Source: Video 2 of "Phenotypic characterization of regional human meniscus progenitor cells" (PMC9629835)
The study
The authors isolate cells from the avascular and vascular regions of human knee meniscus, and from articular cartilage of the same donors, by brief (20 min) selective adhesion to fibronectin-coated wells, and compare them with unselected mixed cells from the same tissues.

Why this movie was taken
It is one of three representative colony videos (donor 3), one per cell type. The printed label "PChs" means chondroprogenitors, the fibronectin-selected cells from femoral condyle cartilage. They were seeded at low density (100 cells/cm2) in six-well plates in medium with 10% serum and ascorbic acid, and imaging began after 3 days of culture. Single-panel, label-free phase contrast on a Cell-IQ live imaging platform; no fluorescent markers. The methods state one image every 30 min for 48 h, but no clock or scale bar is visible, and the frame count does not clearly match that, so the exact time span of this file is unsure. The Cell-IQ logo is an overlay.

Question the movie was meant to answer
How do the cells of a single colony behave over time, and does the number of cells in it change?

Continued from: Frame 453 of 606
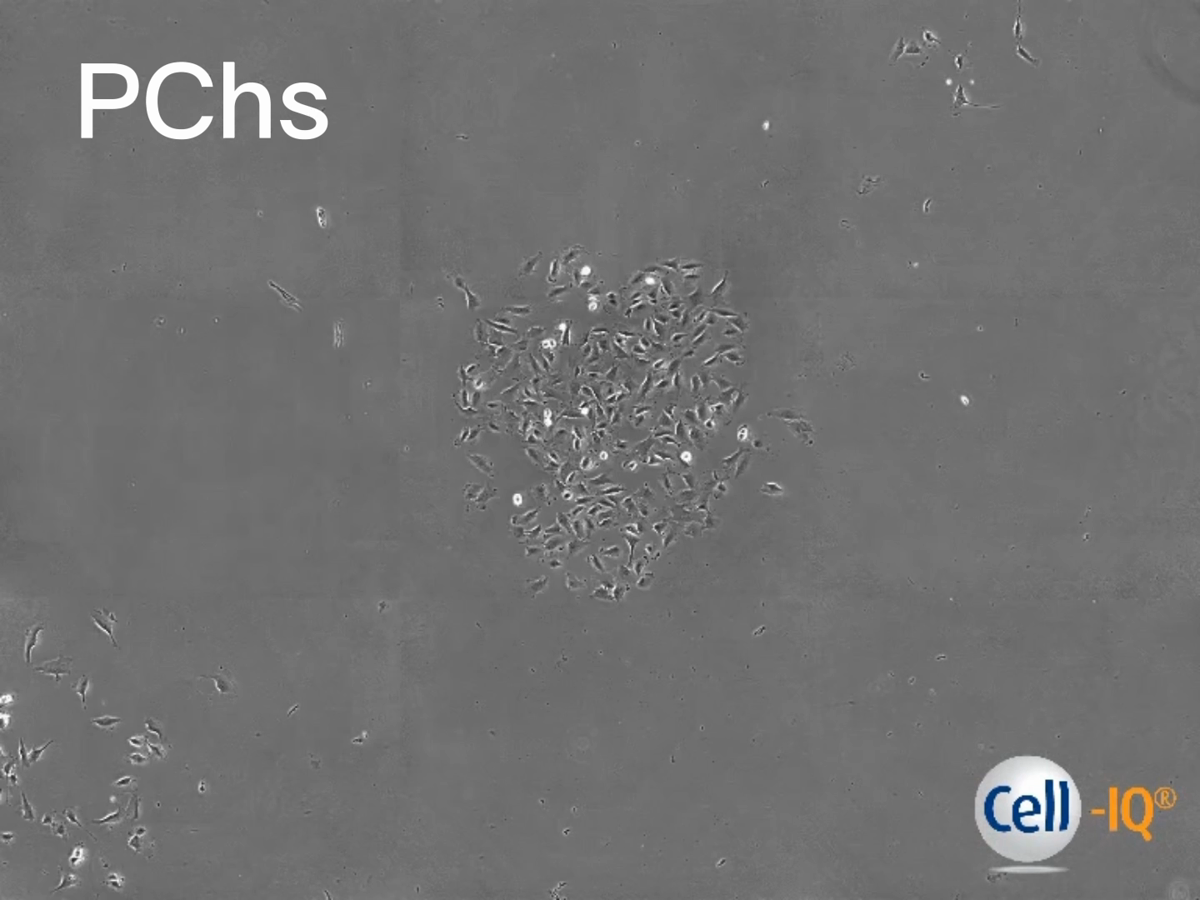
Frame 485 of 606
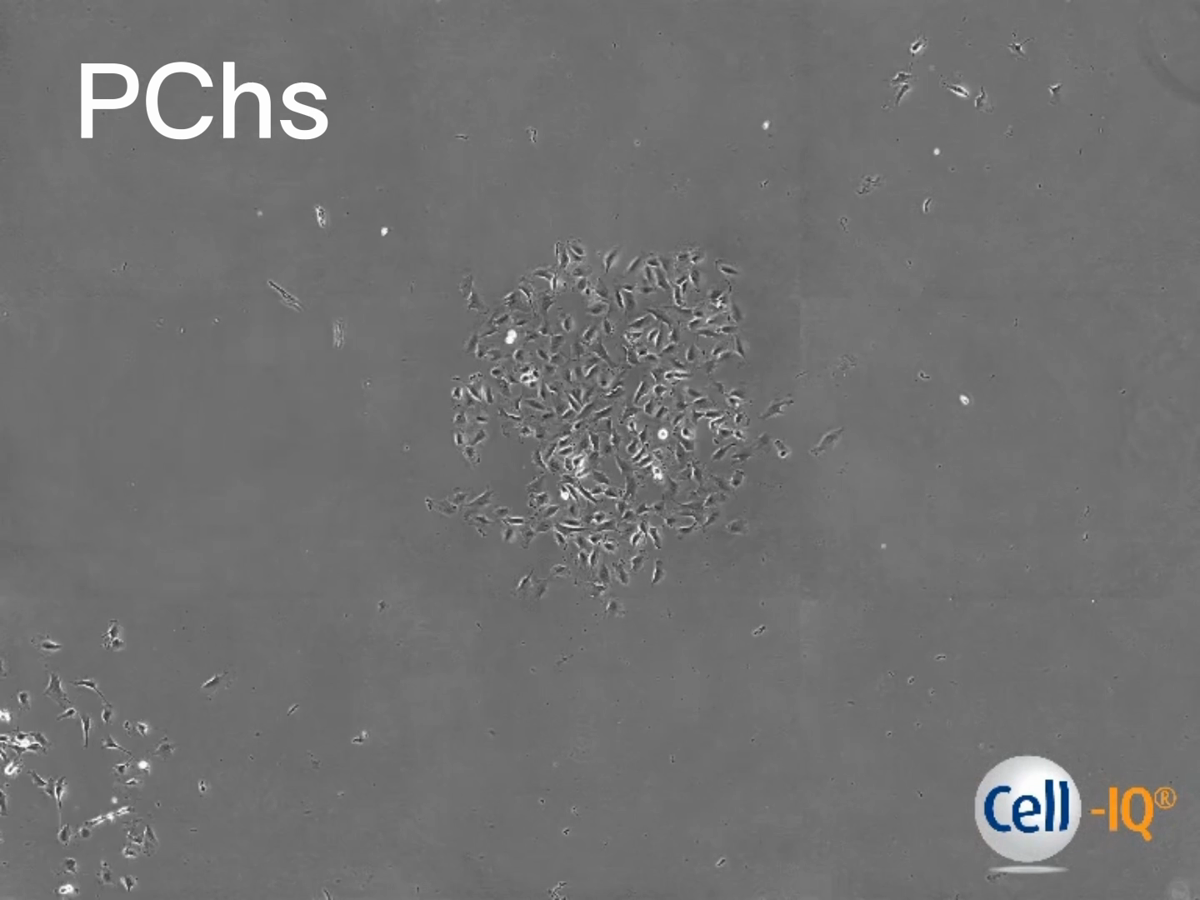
The colony is still proliferating, but the high number of mitoses I just reported was a short-lived wave. About ten round cells fell to roughly two to four, then recovered to about five or six at new sites, mostly inside, with no corpses left behind. I estimate 190 to 240 cells. If the file spans 48 h, about 2 to 3% of cells round at once and a 15-hour doubling time imply rounding of roughly half an hour, consistent with ordinary mitosis.

A straggler beyond the right rim divided clearly: the spread cell became a bright pair, then two small neighbours that respread. On the lower-left flank a cell rounded, became a pair, and cells there then crawled out as a narrow arm. This reopened a notch in the flank I had called filled.

The lower-left group's spindles have partly re-entered its open centre. A bright beaded streak appears there abruptly, probably drifting debris rather than cells.

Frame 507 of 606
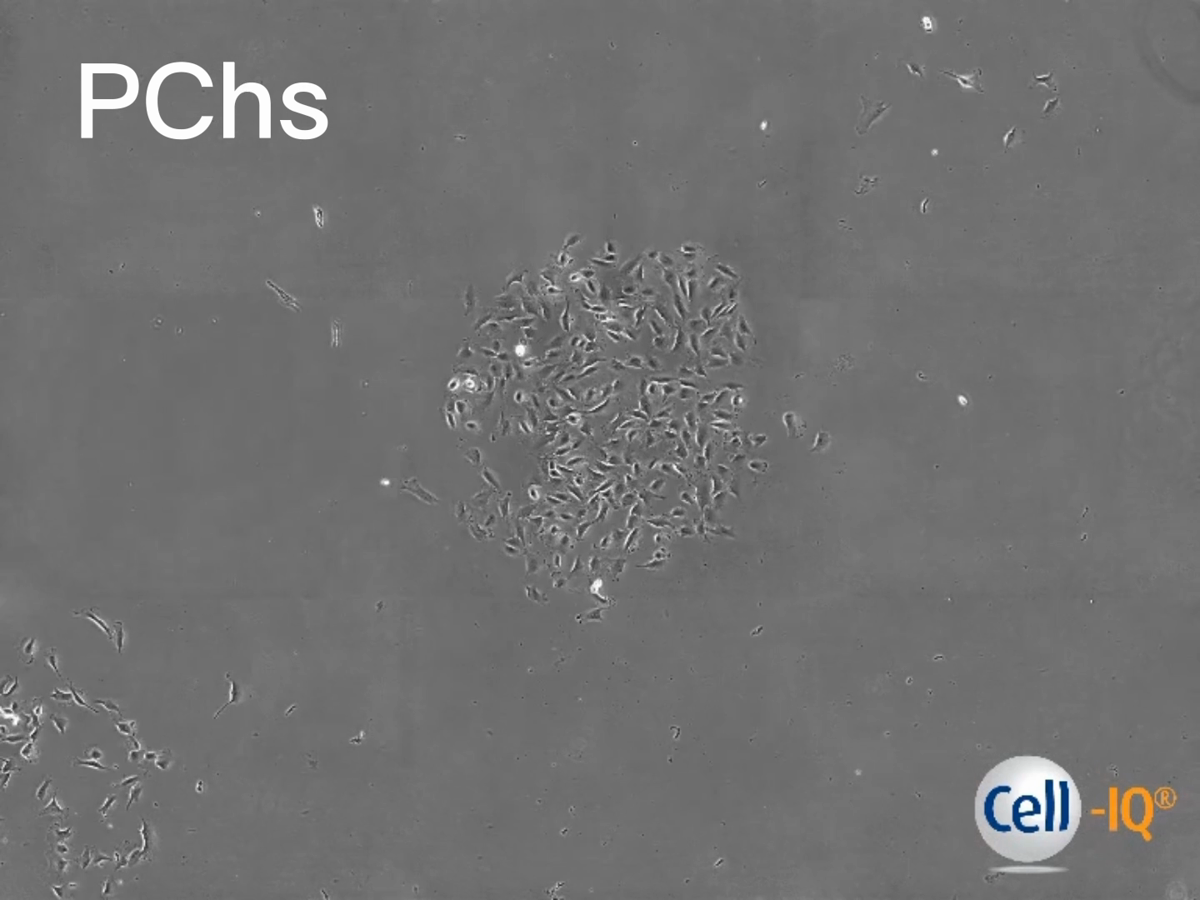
The colony is still proliferating, and several divisions can now be followed from rounding to daughters. Two neighbours in the upper-left interior rounded together and both split into pairs within two frames. One pair flattened promptly; in the other, one daughter has probably flattened while its sister stays bright and round, so it looks late to respread, not arrested. A cell in the lower lobe rounded and is now a bright pair, and a lower-left cell rounded, paired and was replaced by spread cells. At the left rim two neighbours are round but neither has yet split. About two to six cells are round at once, with no corpses accumulating; I estimate 200 to 250 cells.

On the lower-left flank, the arm loosened: its tip cell crawled off alone while others spread along the lower rim, so the notch is now loosely fenced by cells. A bright dot outside that flank moves in a straight, steady line, suggesting floating material and not a crawling cell.

The lower-left group's beaded streak vanished within a few frames, confirming debris. Its cells now line a reopened centre, so the re-entry I described was temporary.

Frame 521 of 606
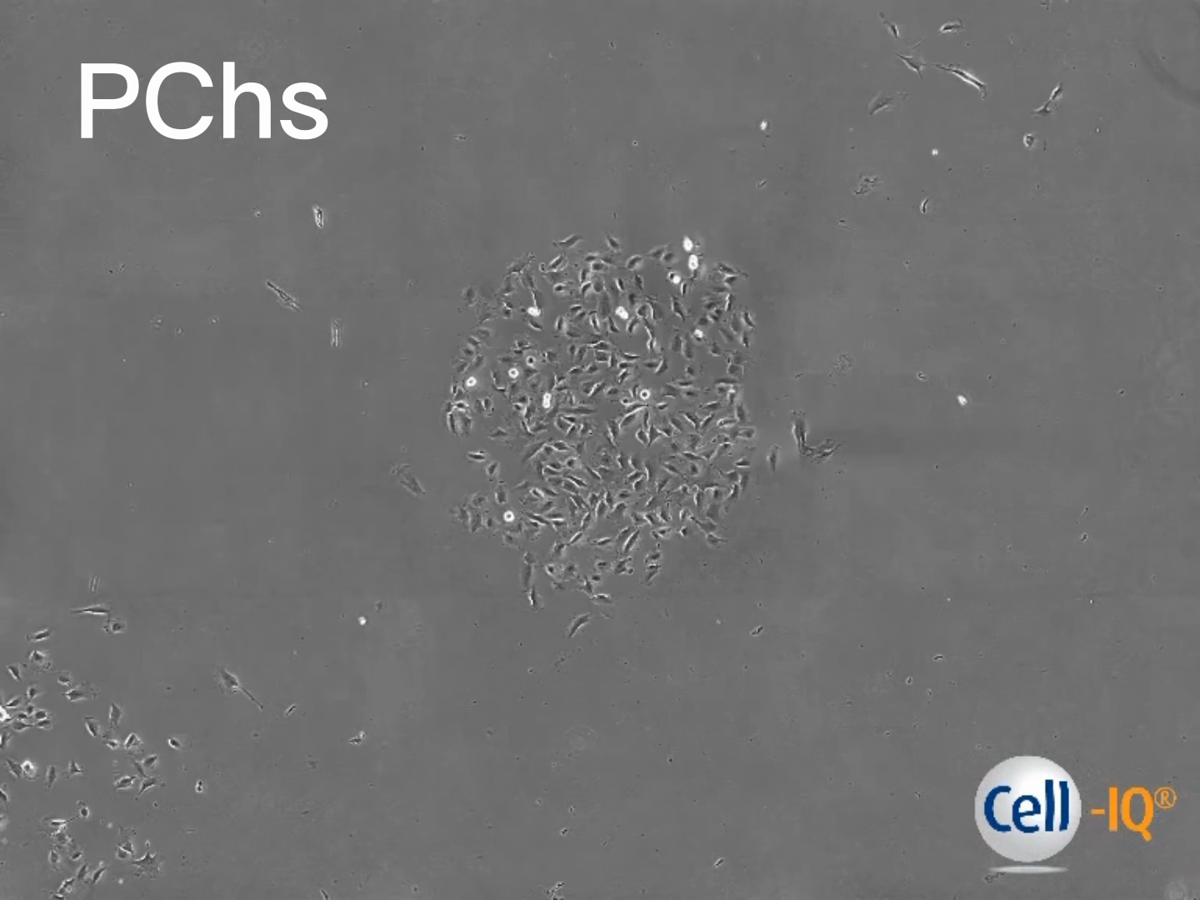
The colony has entered another wave of mitosis, concentrated this time in its upper half. Round or paired cells rise from about four or five to roughly ten or eleven. Three neighbours at the upper-right rim round within a few frames of each other and are now forming pairs, while the lower half holds only one obvious round cell. Similar sisters and cousins dividing near each other could do this, since cycle lengths of close relatives are correlated in other human cells [PMC7018508]. But neighbours do not round together clearly more often here than randomly placed divisions would, so kinship is only a guess.

A straggler beyond the right rim gives the clearest division: it rounds, becomes a pair, then flattens into two small cells beside its neighbour. If the file spans 48 h, that took about half an hour, matching my earlier estimate. The outer of the two left-rim cells left unsplit also became a pair. The upper-left daughter that had stayed bright soon dimmed among spread cells, so it was probably just late to flatten. The lower-lobe pair also respread.

In the lower-left group, the cells lining the centre have scattered again.

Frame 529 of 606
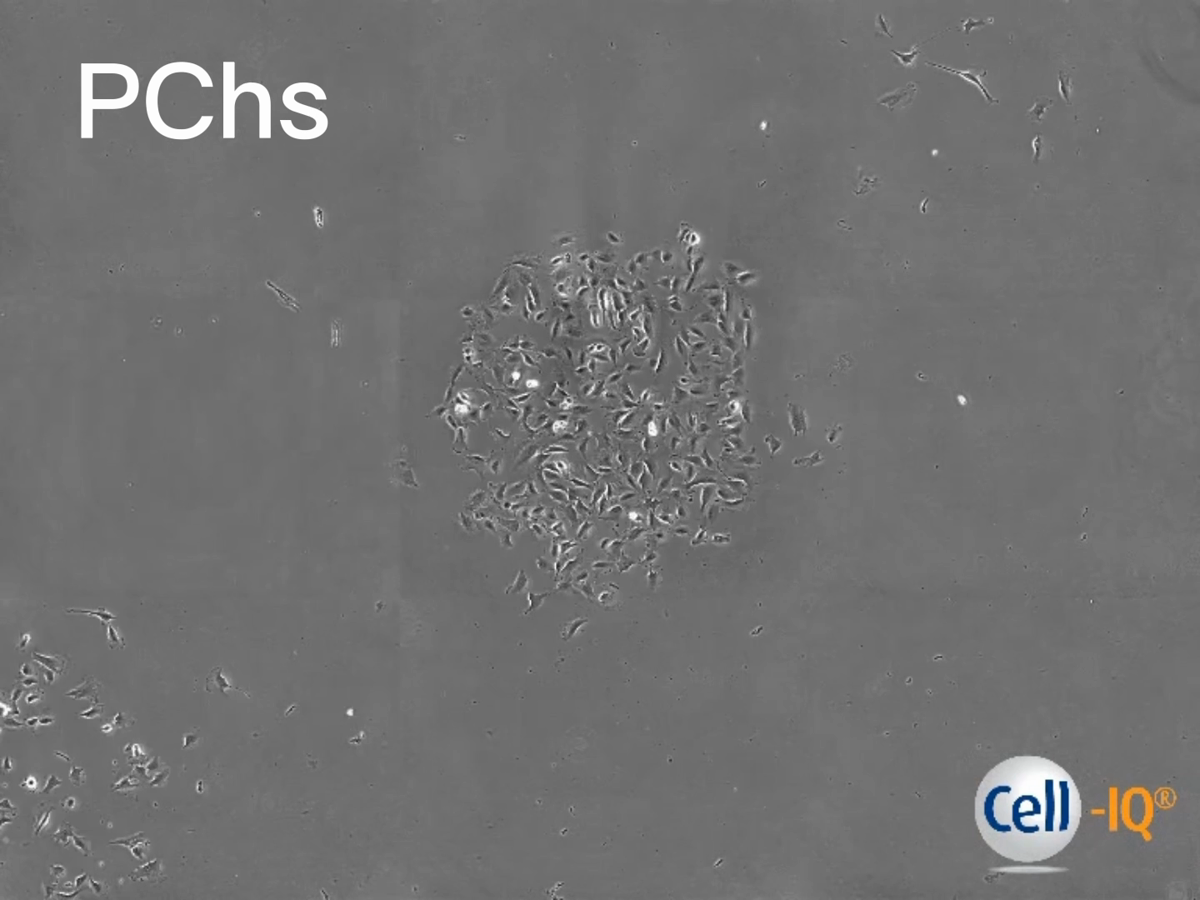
The mitotic wave has moved rather than ended: as the upper-rim cells respread, fresh rounding appeared on the left flank, in the middle and lower down, and for a time nearly all round cells lay in the left half. This weakens my claim that the wave belonged mainly to the upper half. With only about eight divisions at once, such shifts may be chance as easily as kinship.

Many of the newly rounded cells can be followed to daughters. Three on the left rim became bright pairs and a cluster beginning to flatten, several interior cells became small pairs, and a lower-left flank cell paired and respread within the interval. No corpses were left, so I estimate 215 to 270 cells. One lower interior cell rounded and split into a bright pair; one daughter is already flattening while the other remains bright. At an upper interior site that held a bright pair, elongated cells now lie side by side, perhaps daughters aligning with neighbours.

Beyond the right rim, the new daughters and their neighbour crawled apart into three separate cells, again indicating weak adhesion. The lower-left group regrouped loosely, with one cell apparently still round.

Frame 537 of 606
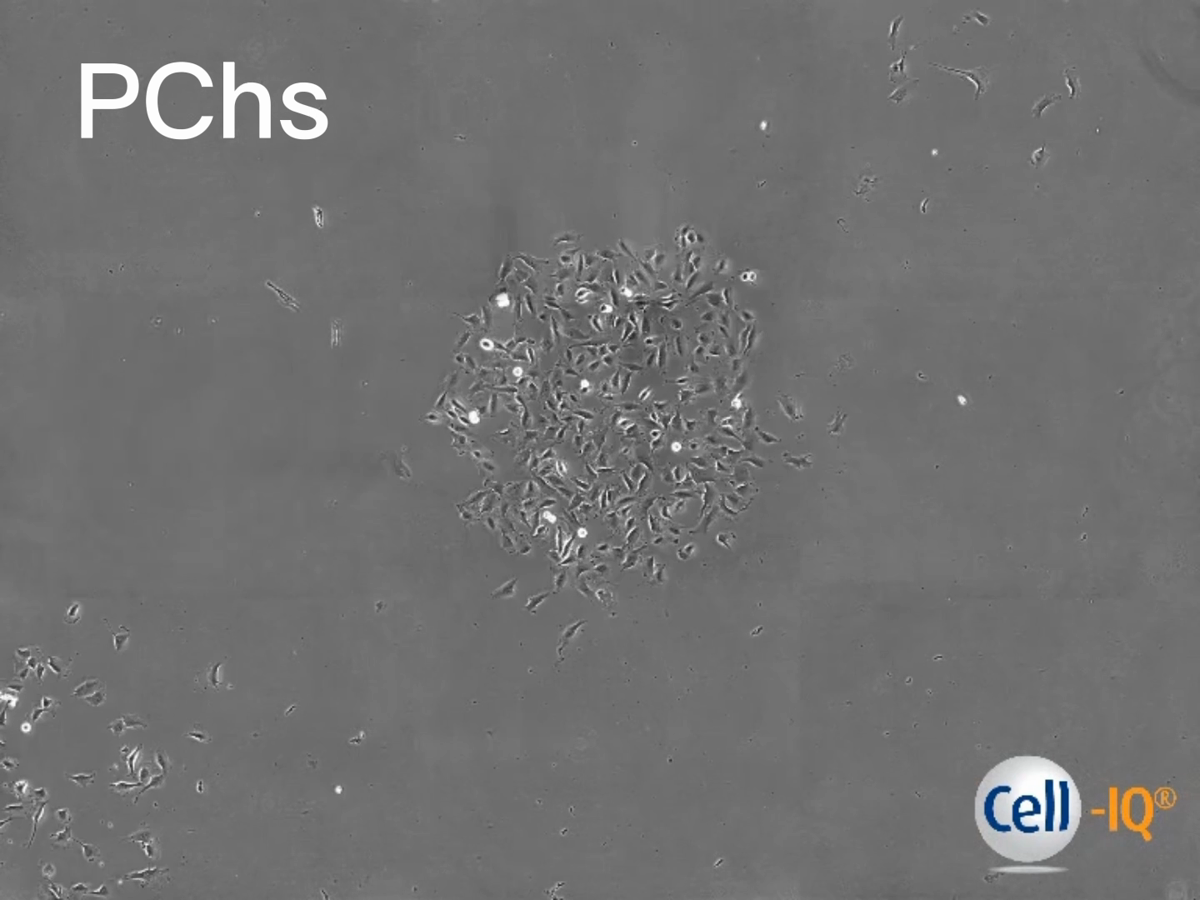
The mitotic wave continues: cells from earlier rounds flatten while others enter division, leaving about a dozen round or paired cells. That is roughly 5% of an estimated 220 to 280, above the usual 2 to 3%. Mitosis is again spread over the upper part, left flank and lower interior, so the wave now looks shared across much of the colony and not confined to one group.

Single round cells at the upper-right rim, upper-left flank and left rim each became bright pairs within a few frames. The left-interior pairs respread just as quickly. In the lower interior, the daughter that had stayed bright kept its round form for several more frames beside spread material, then flattened; sisters need not respread together. At the upper interior site where elongated cells had lain side by side, round cells and pairs appeared, so that alignment was brief.

The outlying groups still cycle. Near the upper-right edge a cell became bright, then two small cells lay there; in the lower-left group, spread cells replaced the round one as another rounded nearby.

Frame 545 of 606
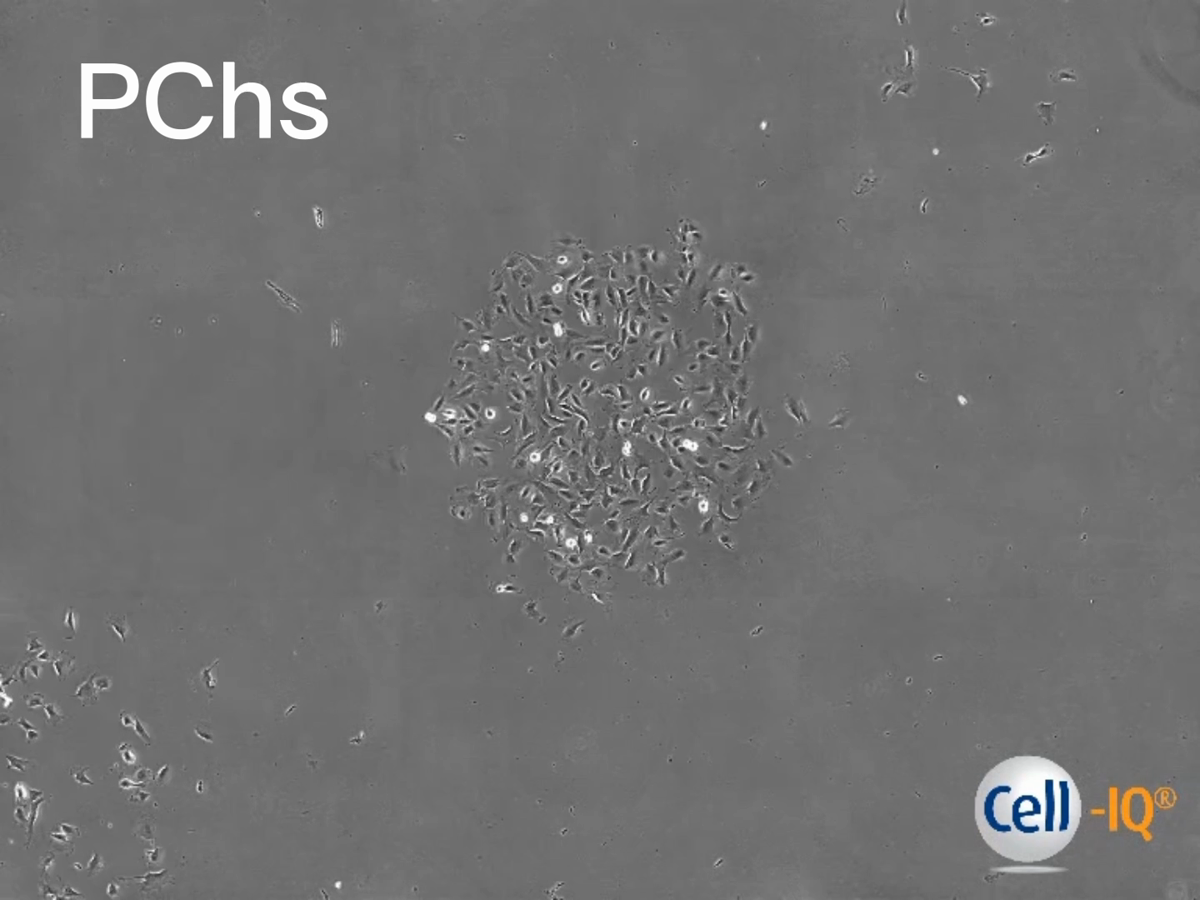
The mitotic wave persists but has shifted toward the left and lower parts of the colony: about a dozen sites still hold round or paired cells, while the upper-right rim is almost quiet. Its earlier bright pair flattened into two small cells within a few frames. In the right interior, one round cell became a pair just as its neighbour rounded; that neighbour is now a pair too. They could be sisters dividing slightly out of step, though a single instance cannot tell kinship from chance. Near the centre another cell drew in, rounded and is now a pair. At the left tip a cell rounded and became a pair beside other rounded or recently divided cells. No corpses accumulate, so I estimate 225 to 290 cells.

Cells with few neighbours divide at a similar pace. A straggler below the lower-left rim became a bright pair that is now flattening. Near the upper-right edge, a spread cell rounded and stretched into a probable daughter pair, all within about 40 minutes if the file spans 48 h. In the lower-left group, two small adjoining cells replaced the round one, and others there are rounding.

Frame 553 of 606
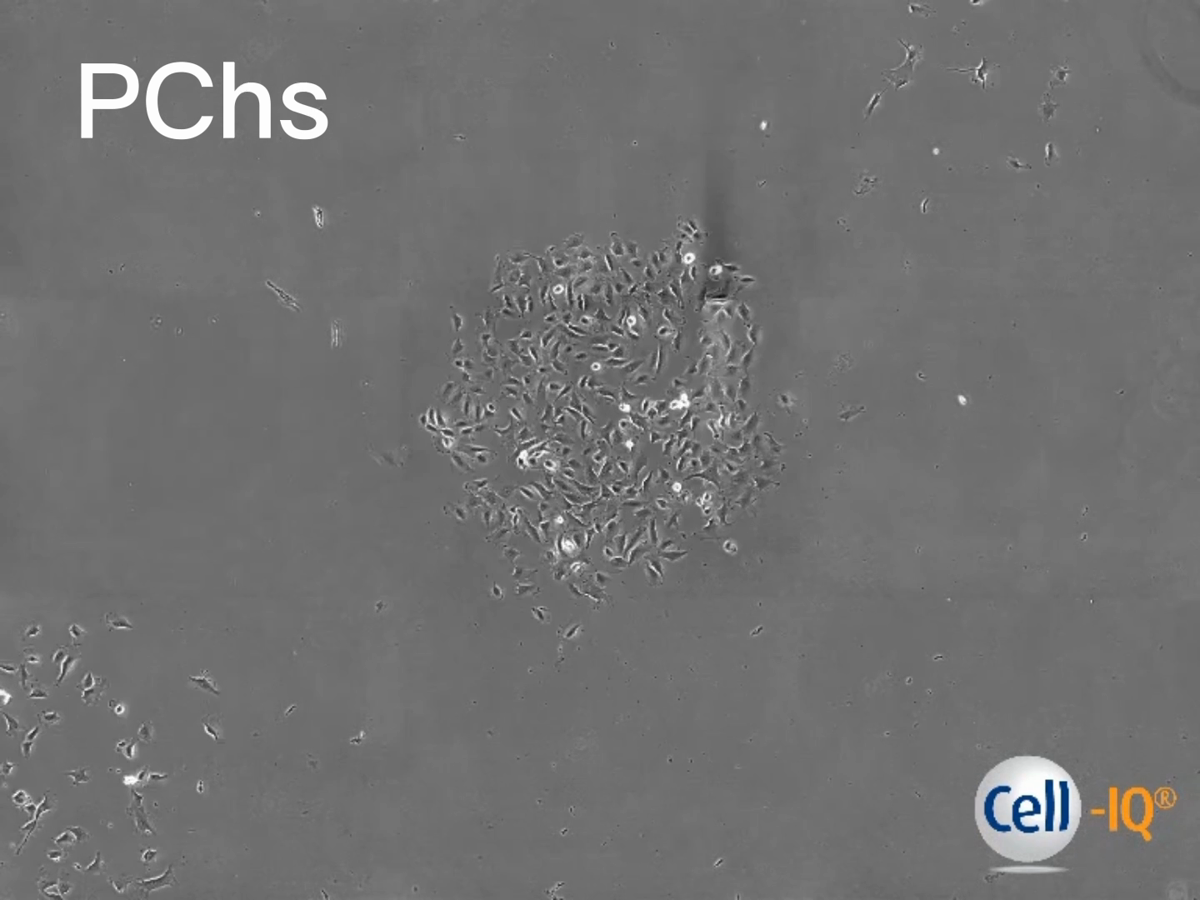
The colony's mitotic wave continues but has shifted again: left-tip cells that were round or paired have flattened into a fan of small spread cells, while the upper-right rim, nearly quiet before, has two round cells. About ten to twelve sites remain round or paired, so I estimate 230 to 300 cells. In the right interior, one pair respread into small neighbours as another cell nearby rounded and became a bright cluster, and a lower-right cell rounded, paired and began flattening. Near the centre, the bright pair lost one bright body within about four frames while the other persists as a small round cell, probably a daughter late to flatten.

The dark smear and hazy strip at the upper right are image-assembly faults, not a gap left by cells.

The probable daughters near the upper-right edge have crawled apart. In the lower-left group, two spread cells replaced a round one while its neighbour became bright and irregular, probably dividing slightly later.

